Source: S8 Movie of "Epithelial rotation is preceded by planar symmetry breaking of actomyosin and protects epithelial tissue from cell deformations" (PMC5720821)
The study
The authors use high-speed confocal live imaging of cultured Drosophila egg chambers, whose follicle epithelium can rotate around the anterior-posterior axis, to ask how non-muscle myosin II behaves at the basal cell surface and how it relates to tissue rotation, the atypical cadherin Fat2 and cell shape.

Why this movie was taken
It is a drug treatment experiment. An otherwise control stage 7 (mid-oogenesis) egg chamber was treated with Latrunculin A, which inhibits actin polymerization (10 µM in 1% DMSO, about 10 min before imaging). Green is MRLC::GFP, the GFP-tagged regulatory light chain of myosin II, probably in flies lacking the endogenous protein, as in the paper's other MRLC lines. Red is a membrane dye marking cell outlines. Single panel, view of the basal surface, anterior to the left. Frames are 6 s apart, with a clock running from 00:00 to 09:54 (min:s). Scale bar 5 µm.

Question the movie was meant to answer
When actin is depleted, what do the myosin signal, the shape of the follicle cells and their position look like over time?

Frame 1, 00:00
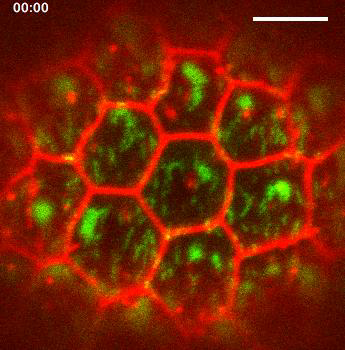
The follicle epithelium is a single cell layer around the germline, with its basal surface, seen here en face, against the basement membrane. At this stage each cell normally carries parallel actomyosin bundles across its basal cortex, perpendicular to the anterior-posterior axis. Other work shows that Arp2/3-driven leading-edge protrusions, polarised with Fat2's help, pull the cells along the matrix so that the egg chamber rotates [PMC9576270]. Myosin II, reported by MRLC::GFP, binds and slides these filaments to generate tension. Latrunculin A sequesters actin monomers, so filaments lost through turnover are not replaced; the experiment asks what myosin, cell shape and cell position do as that scaffold fails.

After about 10 minutes in drug, most in-focus cells hold one or two dense myosin aggregates, compact or elongated and roughly 1-3 µm across. The drug need not have made them: in the same authors' untreated stage 7 egg chamber (S3 Movie), most cells also carry a large myosin dot, tight against or near the trailing border. Here nearly all aggregates sit toward one side of their cells along the rotation axis, as such dots would, but most lie 1-2.5 µm inside the border and several are drawn out, so they have probably lost their hold on the cell rear. The finer myosin is more clearly disordered: instead of the control's long parallel cables it forms puncta and short streaks, still biased perpendicular to the anterior-posterior axis but far less tightly aligned. The cells remain joined as polygons. One frame cannot show whether the tissue or the myosin is moving.

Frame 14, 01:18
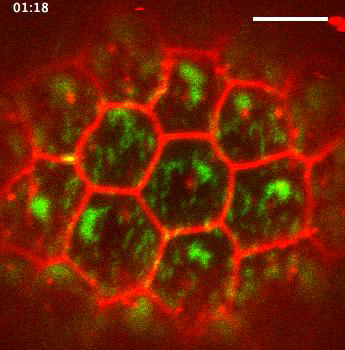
The epithelium is stationary while myosin inside it still slowly rearranges. Cell vertices and outlines hold position to within about 0.1 µm over 78 s, whereas cells in the same authors' untreated stage 7 egg chamber (S3 Movie) move at about 0.6 µm/min, which would have carried these cells most of a micron. Migration therefore appears stalled, and loss of the actin polymerization that drives leading-edge protrusions is the likely reason, though this chamber's own speed before the drug is unknown.

The clearest event is in the cell just below the central one: two myosin foci about 1.5 µm apart stay separate until at least 00:36, then join by 00:54 into one irregular aggregate that persists. Motors may still gather residual filaments, although passive coalescence is possible. The leftmost cell's aggregate also slides about 0.4 µm perpendicular to the anterior-posterior axis, toward the side where its neighbours' aggregates already lie. Most other aggregates and the larger streaks barely move, suggesting they remain anchored to the cortex or to surviving actin. The cells keep their polygonal shapes, so this local gathering transmits little visible deformation to their borders.

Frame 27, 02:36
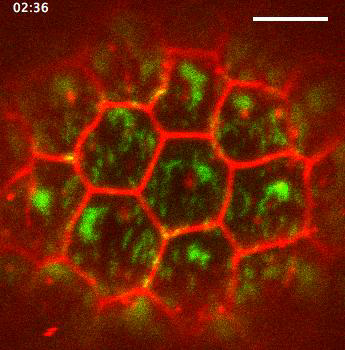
The tissue remains stalled and its basal myosin has settled into a nearly static state. Over this second 78 s, cell vertices show no sustained displacement and cell outlines stay polygonal, so neither migration nor contraction has resumed.

The large myosin aggregates neither disperse nor visibly merge. The pair that joined earlier below the central cell remains one two-lobed mass, and the hooked and crescent-shaped aggregates nearby keep their outlines instead of rounding up. This favours motors locked onto a stiff or anchored actin remnant over freely fluid clusters, though actin is unseen. The leftmost cell's compact aggregate does creep a few tenths of a micron within a stationary outline, so anchorage is probably incomplete there.

In the cell above and to the left of the central one, the diffuse myosin band becomes patchier while its cap at the cell edge persists. Gradual filament loss could explain this, but a slight focus change could too.

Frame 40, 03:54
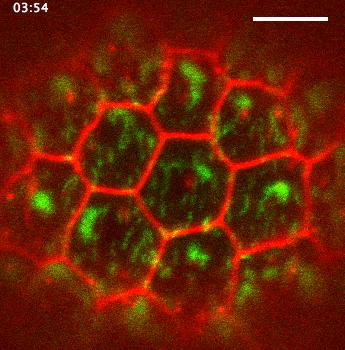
The follicle epithelium stays stalled, and most of its basal myosin remains locked in place about 14 minutes into Latrunculin treatment. Cell vertices and borders keep their positions, so neither migration nor a delayed contraction or relaxation of cell shape has appeared. The hooked, crescent and two-lobed myosin aggregates also keep their outlines, and the leftmost cell's compact focus shifts only slightly. In the cell below it and to its right, parallel myosin streaks still run roughly perpendicular to the anterior-posterior axis, which suggests that some long-lived bundles survive, though actin is not labelled. In untreated follicle cells such bundles have a half-life of about half an hour [PMC8610420].

The main change is at a cell border. Along the contact between the central cell and the one below it, myosin patches brighten from about 02:54, most strongly near the posterior vertex, where the signal rises by more than half by 03:54. The membrane dye there does not rise with it, so more myosin is probably collecting at this border, perhaps on junctional actin that the drug has spared. The border does not bend or shorten, so any added tension is small or balanced. Some other borders and the cell at the lower right edge also brighten slightly, so a small focus shift may contribute. The central cell's aggregate dims only a few percent, as several neighbours' do, without shrinking.

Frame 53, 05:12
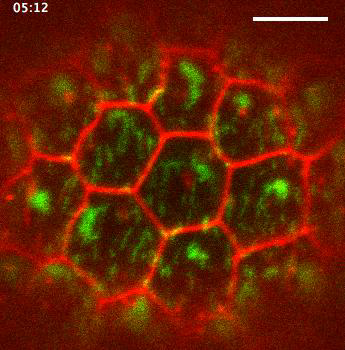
The epithelium remains stalled about 15 minutes into Latrunculin, and its myosin stays in place without further collapse. Vertices and aggregates have shifted together by only about 0.1-0.2 µm, which fits slight drift of the whole sample better than renewed migration, and the cells keep their polygonal outlines. The crescent, hooked and two-lobed aggregates persist, with no clear new merger.

Myosin at the border between the central cell and the one below peaks at about 04:12-04:30 and then recedes, without the border visibly moving. A transient lasting minutes suggests that myosin can still load onto and leave a junction, though focus may contribute. The lower-right edge cell, brighter at 03:54, has dimmed too, which also points partly to focus. The leftmost cell's aggregate slips back about 0.2 µm by 04:42 and returns by 05:12, so it is tethered loosely rather than fixed.

The central cell keeps its faint arc and an aggregate of unchanged size that is only slightly dimmer. Fine streaks roughly perpendicular to the anterior-posterior axis still lie beside the aggregates. Myosin therefore probably remains held by stable filament remnants that it can no longer reorganise into large-scale contraction, although actin and tension are not measured here.

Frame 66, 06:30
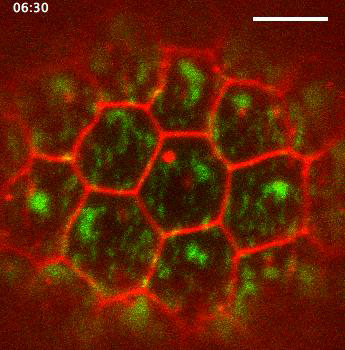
The follicle epithelium remains stalled about 16 minutes into Latrunculin, and its myosin aggregates stay held in place. Cell vertices hold to within about 0.2 µm, the polygonal outlines persist, and the crescent, hooked and two-lobed aggregates neither merge nor disperse. The myosin patch on the border between the central cell and the one below keeps fading and by 06:00 is no brighter than at the start of the movie, so its enrichment there was temporary.

Myosin's finer texture looks weaker at the end: the central cell's arc breaks into faint puncta, and the parallel streaks in the cell to its lower left become more dotted. The lower-right edge cell brightens at the same time, repeating the 03:54 pattern that later reversed, so a slight focus change, with some bleaching, is more likely than sudden filament loss.

A round, dye-positive body about 1 µm wide appears over the central cell at 05:24, is gone six seconds later, and one is seen again at 06:18, moving about 0.8 µm toward the anterior border by 06:30. It could be an endocytic vesicle, which would show that material still moves inside a stalled cell. Dye particles drifting outside the tissue make stray debris equally plausible, and myosin does not visibly follow it.

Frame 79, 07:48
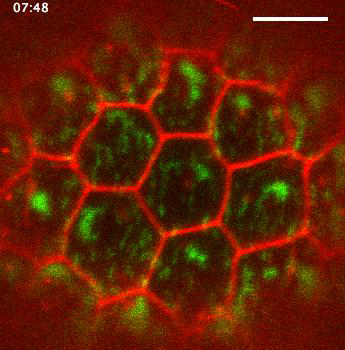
The follicle epithelium remains stalled about 18 minutes into Latrunculin, and its basal myosin is still held in place. Cell vertices stay within about 0.2 µm and the outlines remain polygonal. The large crescent, hooked and two-lobed aggregates keep their shapes and positions.

The central cell's myosin arc, broken into puncta at 06:30, is visible again by 06:42 and faintly present at the end, so the finer myosin network there was not lost. Its main aggregate has nevertheless dimmed by about a sixth in this interval at unchanged size. Myosin in cells near the edge of the in-focus patch does not dim in step, which suggests the focal plane is creeping through the curved tissue, on top of bleaching, rather than general myosin loss. In the lower-right edge cell, a compact myosin focus stands out more by the end while the nearby streaks dim; that could be local gathering, but it also fits this focus change.

The dye-positive body vanishes at 06:36, returns at 06:42, drifts away from the anterior border, then from 07:00 crosses the central cell by more than 3 µm in 18 s, passing its centre, before disappearing by 07:24. Its blinking and its last jump of about 1.5 µm in 6 s make debris outside the tissue more likely than directed vesicle transport, and myosin does not follow it.

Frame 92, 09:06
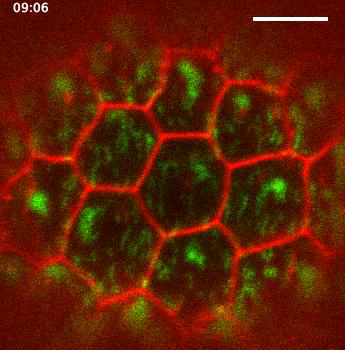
The follicle epithelium remains stalled about 19 minutes into Latrunculin, with myosin changing very little inside fixed cell outlines. Vertices stay within about 0.2 µm, the cells keep their polygonal shapes, and the crescent and hooked aggregates hold their positions, so motor activity is still producing neither migration nor visible contraction.

In the lower-right edge cell, the myosin chain near the border, beside the compact focus, takes on a knobbed, forked form that is evident by about 08:18 and only slightly sharper by 09:06, without getting brighter. Similar lumps were already there earlier, so this is a modest reshaping or a change of focus rather than clear fragmentation of a streak. The focus noted there at 07:48 does persist, so it was probably a real structure.

Elsewhere, fine streaks roughly perpendicular to the anterior-posterior axis remain, including in the cell to the lower left of the central one. Some aligned actin therefore probably still holds myosin, although actin itself is unlabelled.

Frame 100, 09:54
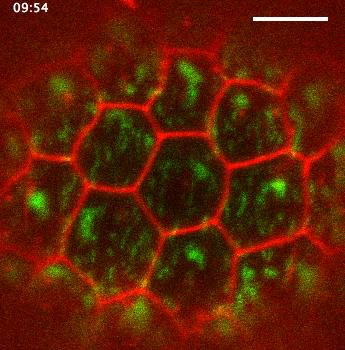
The epithelium ends the recording still stalled, about 20 minutes into Latrunculin, with its basal myosin rearranging only locally. Cell vertices stay within about 0.2 µm, the cells remain polygonal, and the large crescent, hooked and two-lobed aggregates persist in place.

In the lower-right edge cell, the myosin foci near the border brighten from about 09:18, by roughly a third by 09:42, and thicken into an irregular chain, while the separate compact focus does not grow. Local recruitment or clustering is possible, but this cell lies on the curved flank, where signal has risen slowly as the central cells faded, so refocusing may contribute. In the cell just posterior to the central one, a streak about 1.5 µm long, roughly perpendicular to the anterior-posterior axis, is still present, so some aligned actin probably still supports myosin.

Overall, myosin clusters persist without visible tissue movement or cell-shape change, probably because residual actin holds them but too little polymerization remains to drive protrusions. Without pre-drug frames, this movie alone cannot show that the drug stopped migration, though cells in the untreated chamber (S3 Movie) travel at about 0.6 µm/min.

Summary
Follicle cells normally migrate across the basement membrane using actin-driven leading-edge protrusions, while myosin II binds their parallel basal actin bundles and generates tension. Latrunculin sequesters actin monomers, so filaments lost through turnover are not replaced. At 00:00, about 10 min into treatment, most in-focus cells held one or two dense myosin aggregates among short streaks and puncta only loosely aligned perpendicular to the anterior-posterior axis. Large dots are also present in the untreated stage 7 egg chamber (S3 Movie), so the aggregates are probably displaced and reshaped rather than made by the drug. Two foci in the cell below the central one joined between 00:36 and 00:54. The leftmost cell's aggregate crept about 0.8 µm by 02:36, then wandered by no more than 0.3 µm. The large crescent, hooked and two-lobed aggregates stayed in place. Myosin on the border between the central cell and the one below brightened from about 02:54, peaked at 04:12-04:30 and faded by 06:00. In the lower-right edge cell, foci brightened by about a third between 09:18 and 09:42. Myosin in central cells faded by about a third over the movie while the periphery rose slightly, which fits slow focus drift plus bleaching, though some real loss is possible. The cells stayed joined, polygonal and almost stationary. Residual, slowly turning over actin probably holds the myosin, with too little polymerization left for protrusion, but actin is unlabelled.

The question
The movie answers this clearly as a description. Myosin persists as dense aggregates plus weaker, partly aligned streaks. The cells keep their polygonal outlines and their positions: over 10 min the tissue shifts by only about 0.2 µm, mainly toward the anterior, whereas rotation would carry it perpendicular to that axis. Untreated cells in S3 Movie move about 0.6 µm/min in that direction, so normal rotation would have given several microns. Myosin changes therefore occur without visible migration or cell contraction. The movie answers cause only partly. It has no pre-drug frames, DMSO control or actin label, and the first 10 min of treatment are missing, so it cannot by itself show that the drug stopped rotation or reorganised the myosin.

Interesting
1. In eight of nine measured cells the main aggregate lies toward the same side along the axis perpendicular to anterior-posterior (00:00, 09:54). In the untreated S3 Movie most cells' large dots lie at or near the trailing border, and the S5 Movie caption reports that fat2 mutants lose them. The treated cells therefore probably keep a memory of rotation polarity, with the dot pulled 1-2.5 µm off the border in most cells. Confidence is moderate. Test: record rotation direction before adding the drug, then follow each dot through treatment.

2. Latrunculin leaves myosin unusually static, and the hooked and crescent aggregates do not round up. Within cells, the fine myosin pattern still correlates at about 0.67 with itself after 168 s, against about 0.23 in the untreated S3 Movie and 0.31 in the Arp2/3-inhibited S9 Movie, which is also stalled. Stopping migration alone therefore does not seem to explain the freeze; myosin patterning may need actin turnover. Confidence is moderate, since this compares one egg chamber per condition and image noise differs. Test: FRAP on MRLC::GFP and F-actin imaging in both drugs, plus ROCK inhibition.

3. Border myosin between the central cell and the one below rises and falls over about 3 min (02:54-06:00) without bending the border, while the membrane dye there does not rise. Junctional actin may resist the drug longer than basal bundles. Confidence is low, because other borders change slightly and focus drifts. Test: z-stacks with F-actin and E-cadherin markers.

